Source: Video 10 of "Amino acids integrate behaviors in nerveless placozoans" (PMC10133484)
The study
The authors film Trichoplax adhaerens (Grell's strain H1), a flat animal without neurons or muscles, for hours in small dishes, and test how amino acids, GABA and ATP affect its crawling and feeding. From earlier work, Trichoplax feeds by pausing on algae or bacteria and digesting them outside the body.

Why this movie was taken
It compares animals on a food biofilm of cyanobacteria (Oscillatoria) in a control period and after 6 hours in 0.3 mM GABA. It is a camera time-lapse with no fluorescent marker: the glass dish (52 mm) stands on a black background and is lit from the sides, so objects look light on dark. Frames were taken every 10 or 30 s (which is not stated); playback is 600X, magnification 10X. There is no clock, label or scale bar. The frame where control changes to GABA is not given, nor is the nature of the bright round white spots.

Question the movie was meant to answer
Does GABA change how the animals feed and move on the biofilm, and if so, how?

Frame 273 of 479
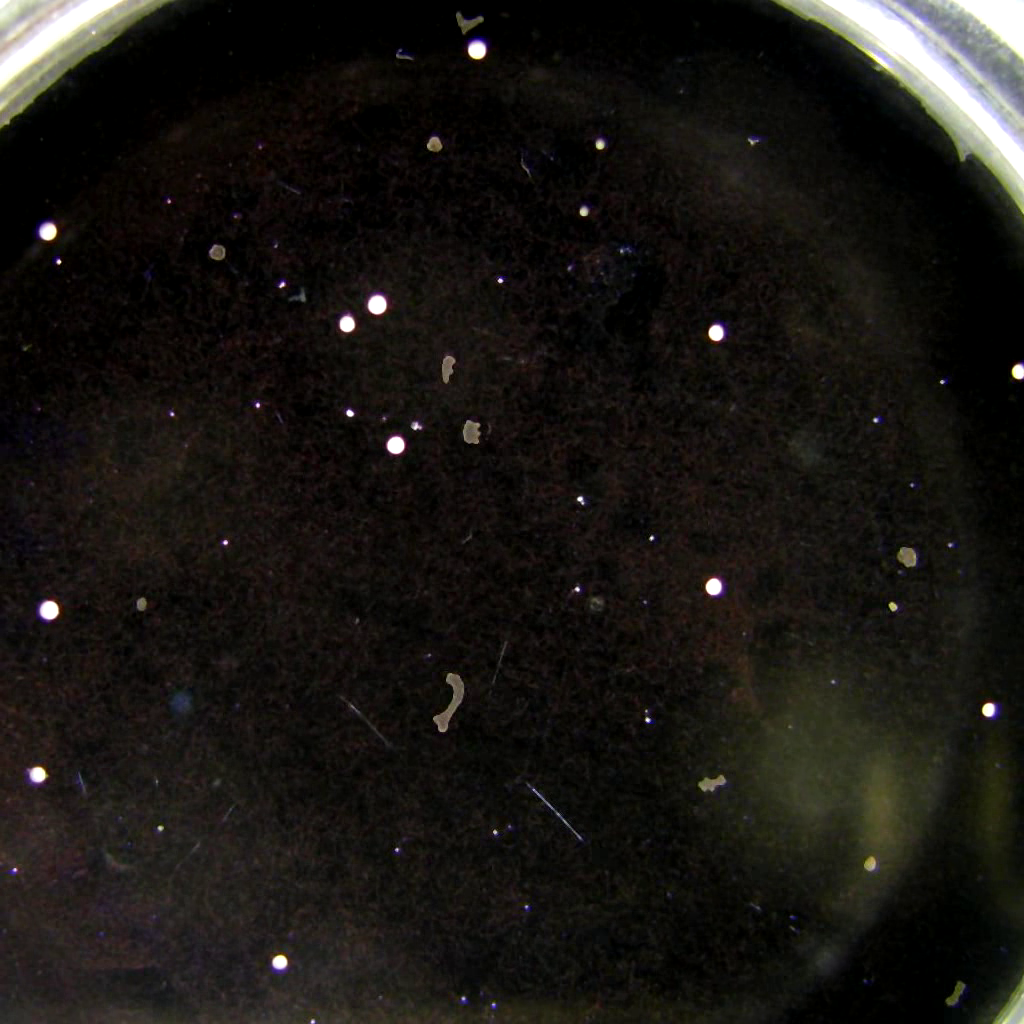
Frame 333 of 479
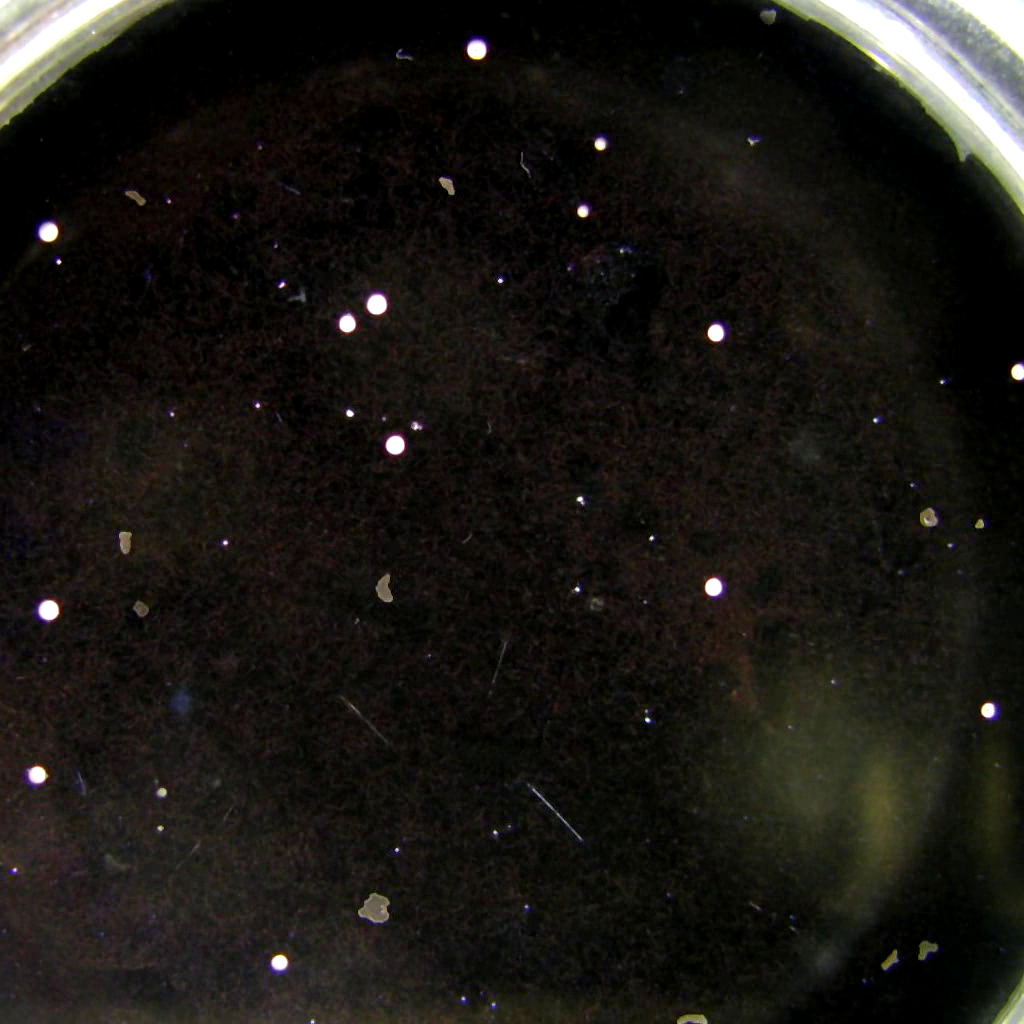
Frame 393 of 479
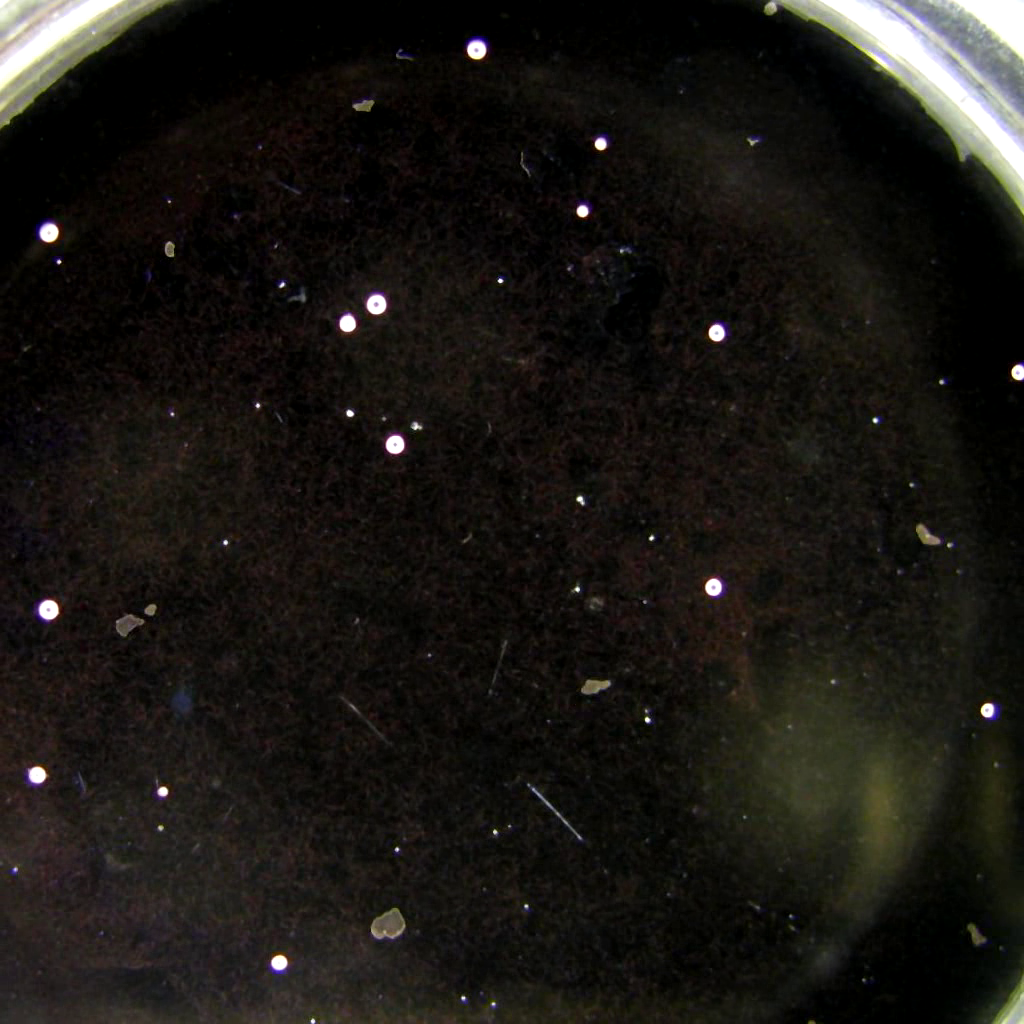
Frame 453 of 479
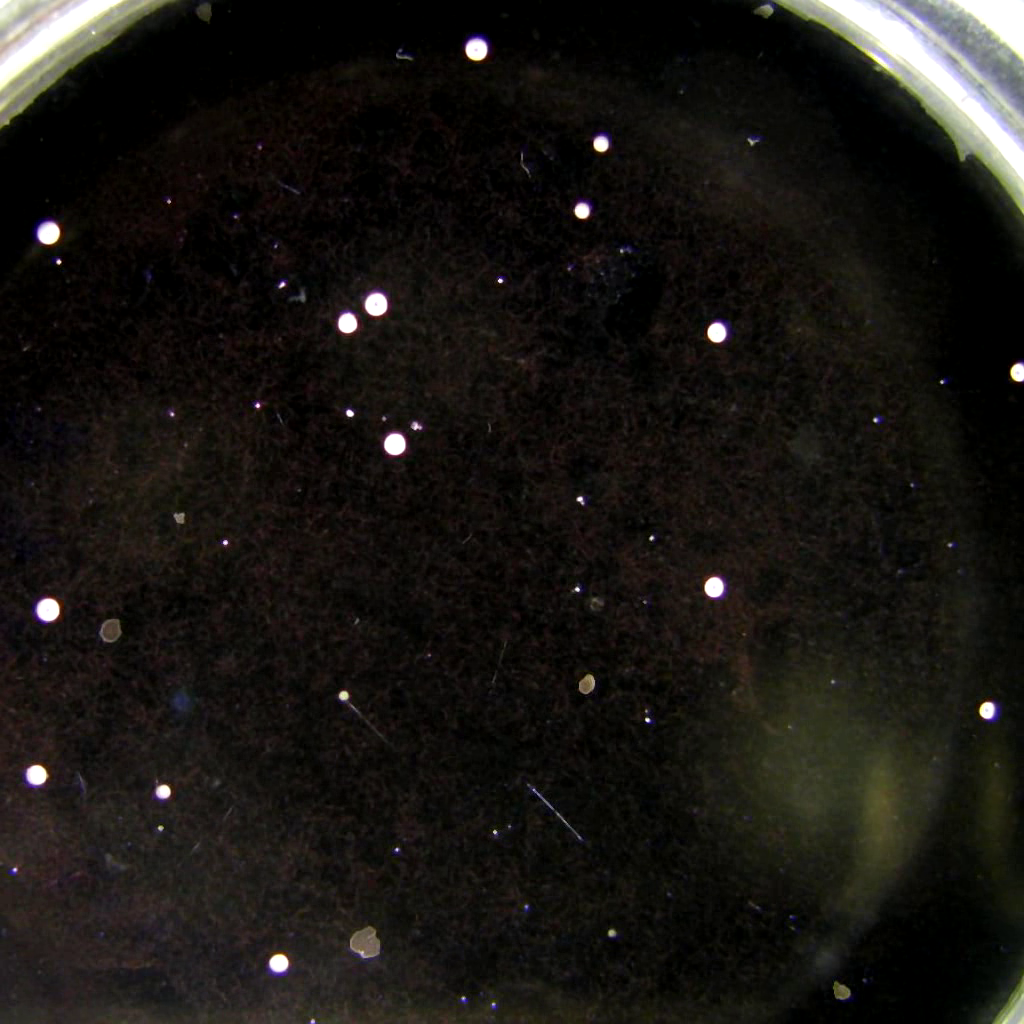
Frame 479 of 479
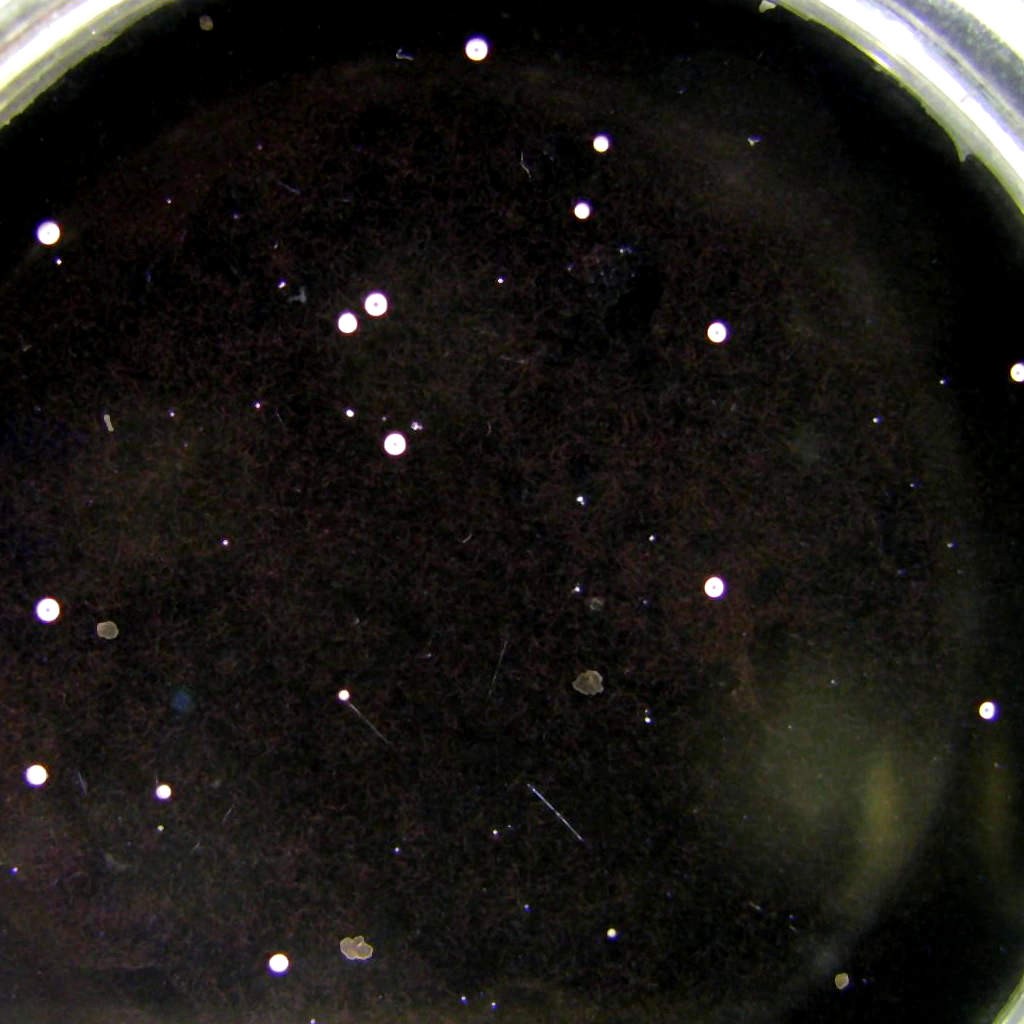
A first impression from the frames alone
A long-distance traveller balls up, then starts cycling in place with each spread broader than the last. After more than 100 frames of travel after the gap, this animal shrinks to a small bright body near frame 410. It then opens to a small disc (424), a larger one (438), tightens (451), and spreads more broadly and more translucently (465, 479), almost without moving. The progressive growth in amplitude at a roughly constant interval looks like a ramped entry into a feeding state, not an on/off switch. It also shows that feeding-like behaviour can restart very late in the presumed GABA exposure. Amplitude and timing may be controlled separately.

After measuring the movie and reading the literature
First feeding spreads are often the smallest
When a nerveless Trichoplax stops travelling and starts feeding-type spreads, its first spread was the smallest of the series in 10 of 15 bouts, with or without the drug; the animal singled out here shows the steepest rise, but the pulses themselves do not grow.

Trichoplax feeds by stopping, spreading flat over food, digesting it underneath and contracting. The first reader saw one animal end a long crawl, shrink to a ball and pulse in place with each spread wider than the last, and proposed a ramped entry into feeding.

What came out against the claims first. The pulse itself does not grow: contracted area rises along with spread area, and the difference stays near 300 px2 (314, 298, 294, 300). Over 15 bouts, the pulse ended larger than it began in only 4. A rise at every step occurs in 5 of 15, and in 2 of 9 clean bouts other than this animal. My own first explanation, re-flattening after the ball, also did poorly: bouts without a ball start small about as often (6 of 9) as bouts with one (4 of 6).

What stands. The sequence is real in every frame at three thresholds: stop at about 400, folded at 401-406, unfolding at 407-409, then peaks of 489, 554, 606 and 670 px2 at intervals of 18-24 frames. Its 1.36-fold rise is the largest of the 15. A weaker version of the reader's idea has support: after travel, the first spread is the smallest of its bout in 10 of 15, against 3.6 expected by shuffling, and in 9 of 14 without this animal. It occurs in control and GABA, so it is not tied to the drug. The reader's refutation test, that others reach full area at once, is met by only 3 of 15, all with merge flags.

Limits. The count was made after seeing the case. Bouts share two dishes and some animals touch. In the S9 control alone it is 4 of 7, and last exceeds first in only 4 of 7. One settled animal left out by my filter is flat to falling. Cilia and food loss cannot be seen, so feeding is inferred and the cause of a small first spread is untested.

The source paper holds the near relative. Fig. 4C and the text report area rising over consecutive glutamate cycles with incomplete contraction. Fig. 1D shows rising troughs on food, though its first plateau is not the smallest. Fig. 6E and the remark on long gliding on Oscillatoria cover late resumption. Figs 7 and S2 give no body area.

I keep a modest claim: in these two movies, first spreads after travel tend to be smaller. It is a new case of a known kind.

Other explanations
1. Re-flattening after the ball. My first choice; it came out weak when tested; about 15%. For: all 6 bouts with a ball (area at or below 0.6 of travel) end larger, median ratio 1.15. Against: the first spread is smallest in 6 of 9 bouts WITHOUT a ball and 4 of 6 with one; no-ball median is 1.09. It may still explain the target's very low start.

2. A graded entry with growing amplitude, as the reader wrote; about 10%. For: small first spread. Against: the pulse ends larger than it began in 4 of 15 bouts and is constant in the target; strict rises are rare. A looser 'first spread is smaller' version is what I keep above.

3. Chance plus selection of a striking animal; about 10%. For: four peaks rise in order 1 time in 24; a control resident has no rise (493, 489, 456, 478, 439, 450). Against: shuffling test p 0.0008 for first-smallest without the target.

4. Drug or glutamate-like cycles; about 3%. For: Fig. 4C and S7 rise. Against: S10 control bouts rise too (ratios 1.14, 1.12, 1.07).

5. Imaging artefact; about 2%. Against: every frame, three thresholds, fixed dots stable.

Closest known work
Nearest: PMC10133484 (opened; source). Same: arrest, spread, contraction, 10-20 min cycles; area rising over consecutive glutamate cycles (Fig. 4C); rising troughs on food (Fig. 1D). Differs: the stated rise is for glutamate on clean glass. What is left as new is only the count on food: first spread smallest in 10 of 15 bouts after travel, drug or not.

PMC4558020 (opened, passages). Same: abrupt pauses over algae, repeat pauses where algae remain, hours of gliding, folding among ordinary movements. Differs: no area per successive cycle in the passages read.

PMC5612019 (opened, passages). Same: slowing, arrest, gradual spreading of edges; SIFGamide causes detachment and folding. Differs: no multi-cycle area.

PMC6737977, PMC8864292, PMC12013895: abstracts only, not opened. Five searches found nothing on spread size along a bout.

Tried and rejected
- My earlier statement that several S9 animals start at full area, by eye from a check: corrected. By rule only 3 of 15 bouts (g0, s7, s11; all merge-flagged) start at 95% or more of their maximum.
- Ball as the cause of the rise: not supported; no-ball bouts also start small.
- Balling up as a general prelude: 6 of 15 bouts (5 of 8 here, 1 of 7 in S9, that one flagged), and control c11 balled up then crawled off.
- Growing amplitude: pulse ends larger in 4 of 15.
- Automatic track before frame 297: identity swap.
- GABA tracks 12-25, 27 and 30-32: static spots or background, excluded; excluding the whole block also removed animal 26, which is flat (526, 509, 511, 491) and counts against a rise.
- S7 after about frame 394: mask touches border. Usable glutamate peaks about 16,400, 22,200, 25,500 px; an earlier pre-glutamate spread was about 19,500.
- S2 segmentation failed. S11 opened, not measured.

